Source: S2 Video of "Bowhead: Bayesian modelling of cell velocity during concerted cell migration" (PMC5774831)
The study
The authors present software that finds the wound in images of cell monolayers, measures its area and perimeter, and estimates the velocity of the cells from these. They test it on MDA-MB-231 human breast cancer cells treated with different siRNAs.

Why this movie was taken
It is an example of wound detection on a scratch assay, in which a gap is scratched in a confluent cell layer. The cells received non-targeting (control) siRNA. One grayscale panel; bright regions are cells and the dark region is the wound. The blue line is the wound border detected by the software, which blurs and thresholds each image and then traces the contour. In the paper's main experiment detection used the cytoplasmic GFP channel; the channel is not stated for this movie. Printed labels read "MDA-MB-231 Detection" and the time, 01 to 17 hours, over 17 frames (about 1 h apart). No scale bar is shown.

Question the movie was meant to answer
How do the wound and the cells at its edges behave over time, and how does the detected border follow them?

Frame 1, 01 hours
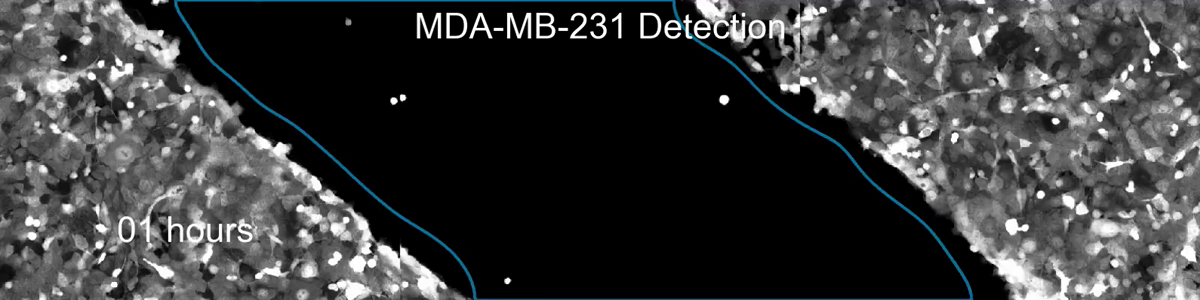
MDA-MB-231 cells form a confluent sheet on both sides of a scratch that has stripped a diagonal strip of neighbours away. These breast cancer cells are known to be mesenchymal, with little E-cadherin, so they crawl as loosely coupled individuals rather than as a tightly sealed epithelium. Facing free space, such cells normally polarise, extend actin-driven lamellipodia, grip the substrate through integrins and pull forward, while contact restrains movement toward the crowded side. The control siRNA should leave this machinery intact, so the movie probes baseline closure, against which knockdowns can be compared.

At 01 hours the wound is wide and essentially empty, holding only a few small round bodies, probably detached or dying cells. Many margin cells are bright and compact, packed into a nearly continuous rim, which suggests they are thick, retracted or piled up by the scratch and have not yet spread. Faint, short fringes on some of them may be early protrusions. Behind them, cells are flat and closely packed, with very unequal signal that could reflect thickness or, if this is GFP, expression level. Rounded bright cells among them could be mitotic, dying or loosely attached.

The detected border lies inside the gap, ahead of the cells, as expected from blurring before thresholding, so it slightly understates the open area.

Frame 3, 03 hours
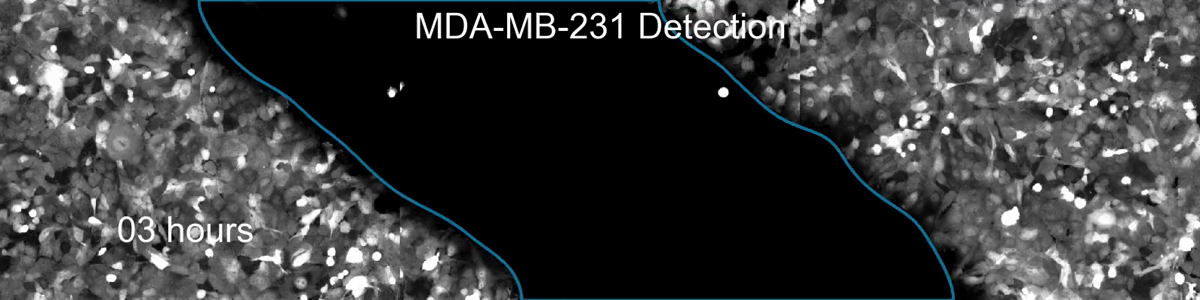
The margin cells are switching from retracted to spread and have begun moving into the gap. By 02 hours the bright rim had broken up on both sides, replaced by dimmer, broader cells with ragged fringes that reach farther out by 03 hours. Flattening spreads the same cytoplasm over more area, which would explain the dimming, and lamellipodia newly anchored by integrins probably drive it. Much of this early advance may therefore be spreading rather than movement of whole cells. Just behind the left margin, some compact cells have become spindle-shaped with tails pointing away from the wound, suggesting that polarised crawling is starting there too.

The cells gained on the detected border about equally on both sides, their faint fringes closing at least half of the distance to it, so the border underestimates their early advance; the very bright rim probably pushed the blurred threshold outward at first.

Several rounded cells behind the left margin stayed round and in place for two hours, making mitosis less likely for them than death or poor attachment.

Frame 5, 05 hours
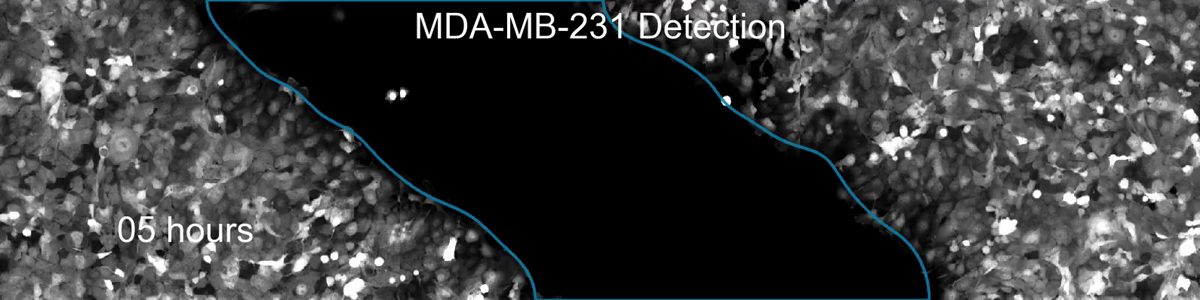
The margin cells are now crawling as well as spreading, and they have nearly used up the space between themselves and the border. On the left, a bright cell with a fan-shaped front moved from behind the border at 03 hours to straddle it by 05 hours, with a second bright cell following closely. Because whole cell bodies shifted, spreading alone cannot explain this; actin protrusion, integrin grip and rear contraction probably drive it.

Broad, dim cells with distinct brighter centres now form a band several rows deep behind the left margin and have filled a notch there. Cells behind the leaders are therefore probably thinning and loosening too, as space opens ahead of them.

Measured against cells far from the wound, both fronts advanced by about the same amount, roughly 5% of the starting wound width each. At the upper right, however, the cells are scattered around dark pockets, which the software counts as covered. Elsewhere thin protrusions now cross the border, so it no longer consistently runs ahead of the cells: blurring misses faint lamellae.

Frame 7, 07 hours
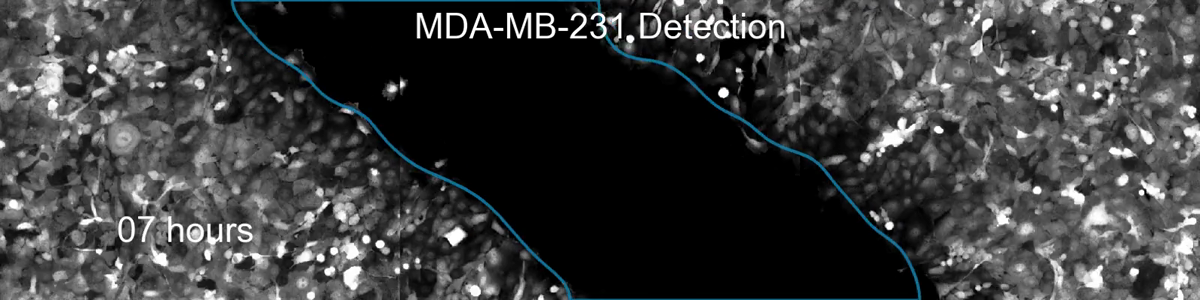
Both sheets are advancing at about the same pace. The left border seems to move several times farther than the right, but the giant cells and persistent round cells far from the edge all shifted the same way between 06 and 07 hours, so the field itself moved along the left sheet's direction of travel. Relative to them, each front gained about 4% of the starting wound width in two hours. The left leaders kept pace, with fan-shaped fronts at or just past the border. The band of broad, dim cells has deepened behind both margins, so spreading probably passes back through the rows as neighbours move ahead.

The cells' loose coupling now shows, as one small bright cell stands alone in the gap ahead of the left front by 07 hours. It probably broke away from the margin, where thin protrusions crossed the border at 06 hours. On the right, a cell has pushed a curved lamella past the border, so leaders emerge on both sides.

A round cell touching the right border at 05 hours hardly moved while the border passed it, consistent with poor attachment. By contrast, the bright bodies in the gap lost their smooth outlines and grew ragged edges, so calling them dying was probably wrong: at least one seems to be attaching and spreading, though an image seam there obscures whether they are two cells.

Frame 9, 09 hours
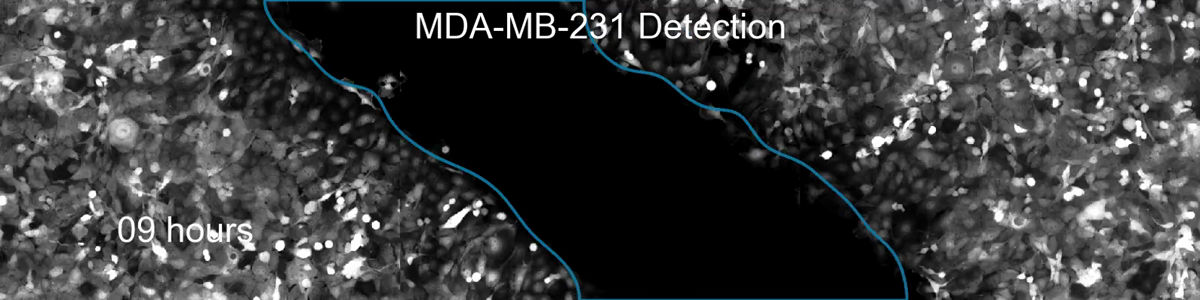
Both sheets keep crawling in at similar rates, and each is fastest toward the upper end of the wound and slower lower down. The right cell that had pushed out a curved lamella crawled farther into the gap in the first hour, then stalled, and the border has almost reached it, so leaders here advance in bursts and do not hold fixed roles. Part of the left bulge may be an artefact, as blurred signal from the nearby body in the gap could pull the contour forward.

Some cells behind the margins are probably dividing. On the left, small bright pairs appear near the margin at 09 hours, about where single cells lay at 08 hours, as expected of new daughters. On the right, six small bright bodies, absent at 07 hours, lie clustered just behind the front at 08 hours and have dispersed an hour later. Three neighbours dividing together would explain them, but transient rounding or fragments would too. A bright, blocky cell on the left rounded and then stretched into a spindle toward the wound.

The lone cell ahead of the left front moved slightly farther but became rounder, suggesting weaker grip or mitotic rounding.

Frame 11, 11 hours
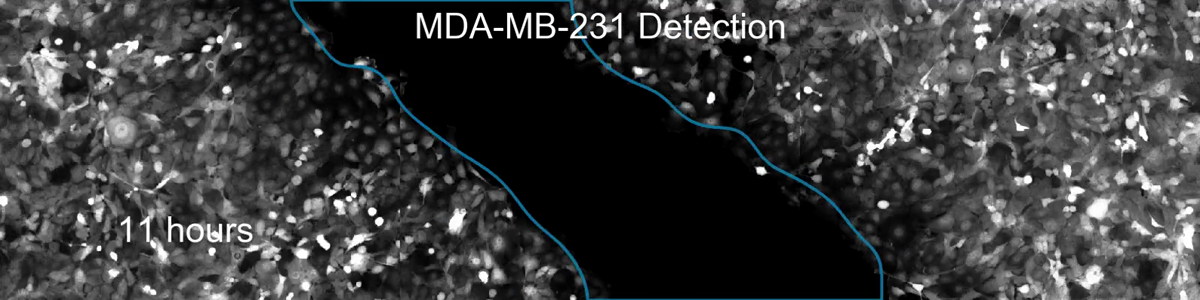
Both sheets keep crawling in at equal overall rates, but unevenly along their length. The left front gains nearly twice as much along its upper half as lower down, the top mainly in the second hour, while the right gains least at its upper end and fairly evenly along the rest. At the lower right, broad, dim cells line the front, so thinned, spread rows probably supply the advance. A left leader moved forward in both hours, its ragged front at the border.

The margin has reached the cells ahead of it. The border now takes in most of the ragged body in the gap, and the rounded lone cell is no longer distinct; it probably spread or rejoined its neighbours. On the right, the stalled leader just past the border advanced again but became brighter and compact, perhaps contracting.

The blocky left cell shortened, then lengthened again almost in place, so its earlier stretching was not yet productive crawling. Far behind the left wound edge, cells change shape around a persistent hole while a giant, possibly polyploid cell hardly moves, so net migration remains concentrated near the free edge.

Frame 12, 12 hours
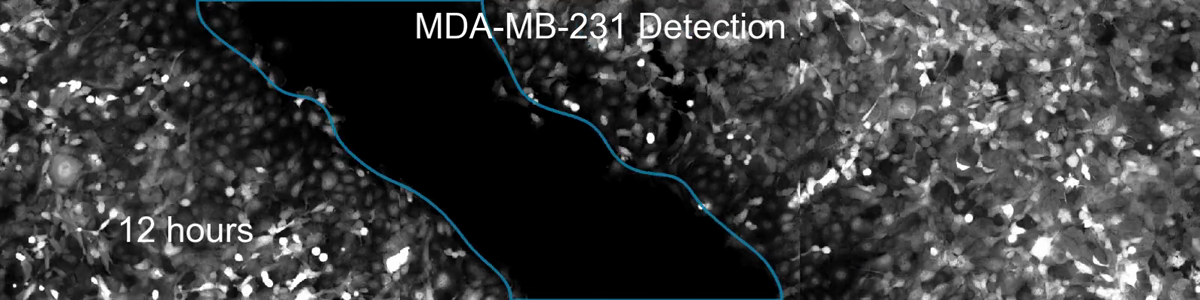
The apparent leftward jump of both fronts is not migration. The giant cell, the inner left cells and the bright streak on the right all shifted together, so the field itself moved. Relative to these landmarks, real advance is modest: the right sheet gains most at its lower end, where broad, dim cells line the front, while the left gains a little along its lower half and almost nothing near the top.

The right leader that had become compact hardly moved, and the border has now reached it. Cells beside it have thus caught up, consistent with contraction or weakened grip stalling it.

Behind the left front, a ragged, tailed cell has rounded into a bright sphere, its thin tail still in place. It probably released most of its adhesions, leaving a retraction fibre, before mitosis or detachment; no daughters are visible yet. The very bright blocky cell nearer the wound lost its frayed fringes and elongated, but again without travelling.

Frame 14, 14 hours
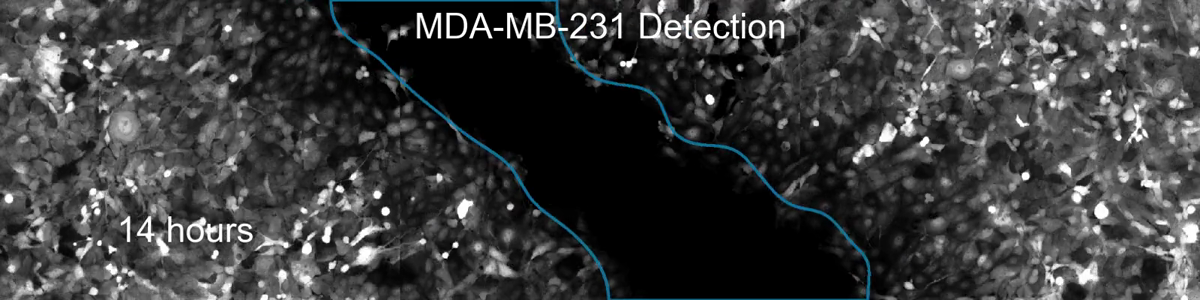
The sheets keep crawling toward each other, but most of the apparent jump by 14 hours is another field shift: the giant cell and the bright streak across the wound moved together, up and right. Relative to them, the right front gained most in the first hour, especially low down, while the left gained most in the second, notably in its upper half. An apparent retreat at the lower right probably reflects newly exposed tissue and contouring near the image edge.

A ragged cell at the upper left crossed the border and now stands alone in the gap, while a fainter cell ahead of the right front also advanced. Loose coupling probably lets such cells outrun followers, and blurring leaves them uncounted. Just behind the left front, close to where the ragged cell broke away, a bright sphere at 13 hours is replaced by a tight cluster of three small bodies at 14 hours. This is probably one cell dividing, perhaps abnormally into three, or breaking into fragments.

The rounded, tailed cell had regained ragged protrusions by 13 hours, so my detachment suggestion looks wrong; transient rounding fits, though division is not excluded. The blocky cell frayed and then compacted again, probably cycling between protrusion and contraction without sustained travel.

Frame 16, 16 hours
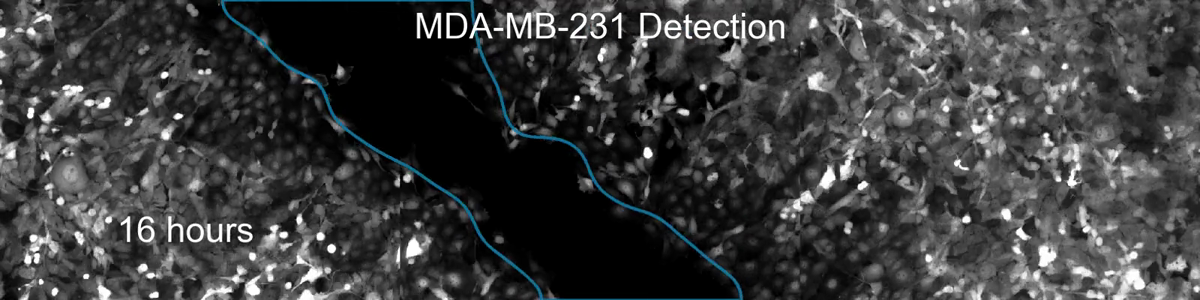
Both sheets still close the wound and have not yet met, but the large displacement in the second hour is another field shift: the giant cells and the bright streak all moved together, and barely shifted in the hour before. Relative to them, the right front gained most, especially low down, where the border partly caught up with faint, thin cells already ahead of it. The left gained less, mostly along its lower half.

The cells that had broken away move in bursts. The bright scout at the upper left advanced in the first hour and then hardly moved, while the border reached its dim, ragged neighbour. Ahead of the right front, a faint cell advanced and is now a thin spindle, probably crawling along its long axis. A ragged right leader advanced, then stalled, and the border now crosses it.

Several cells behind the left margin are probably dividing. Two small spheres joined by a thin thread at 14 hours were replaced by two spread cells by 15 hours, probably daughters separating and re-adhering; elsewhere a single round cell at 15 hours gave way to two equal, touching spheres by 16 hours. The blocky cell did not divide: an image seam splits it.

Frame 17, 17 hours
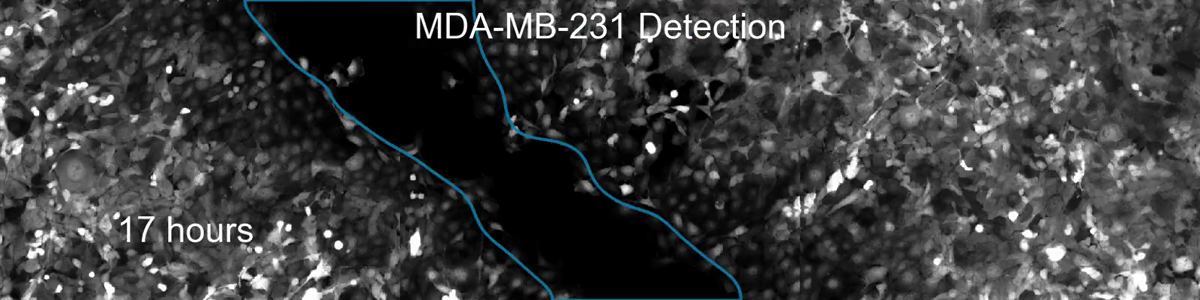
Both sheets are still moving inward, and the wound remains open at the last time point. The giant cell and the persistent spheres again shift together, a small rightward field shift. Relative to them, the left border gains mainly along its middle and almost nothing at its lower end, while the right makes modest gains that the shift largely hides.

The cells ahead of the fronts do not move in step. The left scout shifts only a little, but its dim, ragged neighbour, which straddled the border an hour ago, has come away from the margin and now lies beside it in the gap. A cell can therefore leave the sheet and move about a body length within an hour. The spindle ahead of the right front moves a little farther and becomes shorter and brighter. It probably retracted its rear, so its elongation was one phase of a crawling cycle. At the left margin, a leader keeps thin protrusions ahead of the border.

Behind it, two touching small spheres of similar size have appeared, probably new daughters, though fragmentation or a nearby image seam could explain them. The blocky cell is narrower and longer without clear travel. Division may add cells, but spreading and crawling at the edge remain the likelier drivers of closure.

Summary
MDA-MB-231 cells close a scratch mainly by spreading and crawling into free space, probably using actin protrusion, integrin grip and rear contraction. At 01 hours a compact, bright rim faces a nearly empty gap. By 02–03 hours the rim has flattened, and by 05 hours whole cell bodies are moving forward. Until 11 hours both fronts advance at about the same pace; from 05 hours bands of broad, dim cells deepen behind both margins, so the response reaches several rows back. Leaders advance, stall and are caught up, so leadership rotates. One cell stands alone by 07 hours, and between 12 and 17 hours a few more move apart from the sheets, as expected for loosely coupled mesenchymal cells, then crawl in bursts. Probable divisions, clearest at 14–16 hours, may add cells but look secondary. At 17 hours the wound is still open, with about 36% of its starting detected area left. The loss is fairly steady, near 4–5% of that area per hour at first and 3–4% later, with no visible arrest.

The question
The movie answers it partly. The overall narrowing is clear from 01, 05, 11, 14 and 17 hours: both edges advance, unevenly along their length. The border follows this well but starts ahead of the cells (01), is met by them (05), and later excludes thin protrusions and isolated cells (14, 17) while counting dark pockets as covered. Gap width is more trustworthy than the speed of one side, because the field shifts strongly at 12, 14 and 16 hours and slightly at 03, 07, 09 and 17 hours. The left's apparent lead around 07 hours is such drift: relative to cells far from the wound, the two sides gain equally. One field, without a scale or knockdown, cannot give absolute velocities or siRNA effects.

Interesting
1. Broad, dim cells form deepening bands behind both fronts (05–17 hours). Cells near the edge move inward fastest, those about a quarter of the starting wound width back at roughly half that speed, and those half a width back hardly at all, alike on both sides. Such a gradient should pull rows apart and stretch cells, so area is gained partly without added cells. The bands and gradient are clear; thinning is moderately sure, because reporter level or illumination could contribute. Nuclear labelling would give density, and confocal sections would give height.

2. Cells that leave the sheet move in bursts and change shape, yet gain no lasting lead: from 13 to 17 hours the left scout and the right spindle each move toward the other side about as far as the nearby front. Other work found that MDA-MB-231 cells detach and move with little direction while closing a gap, whereas myoferlin loss, which restores E-cadherin, makes them slower but cohesive and directional (PMC3935829). Only two cells could be followed, so I am fairly sure of their paths but not of the cause. Tracking many single and margin cells, with and without raised E-cadherin, would test it.

3. Bright bodies in the gap become ragged by 07 hours, so loose cells may reattach and seed the wound. Scratching is not required: in the study's exclusion-zone movie similar bodies lie in the gap and spread within about two hours. Confidence is moderate, given a seam here. Washing before imaging, with a viability dye, would test this.

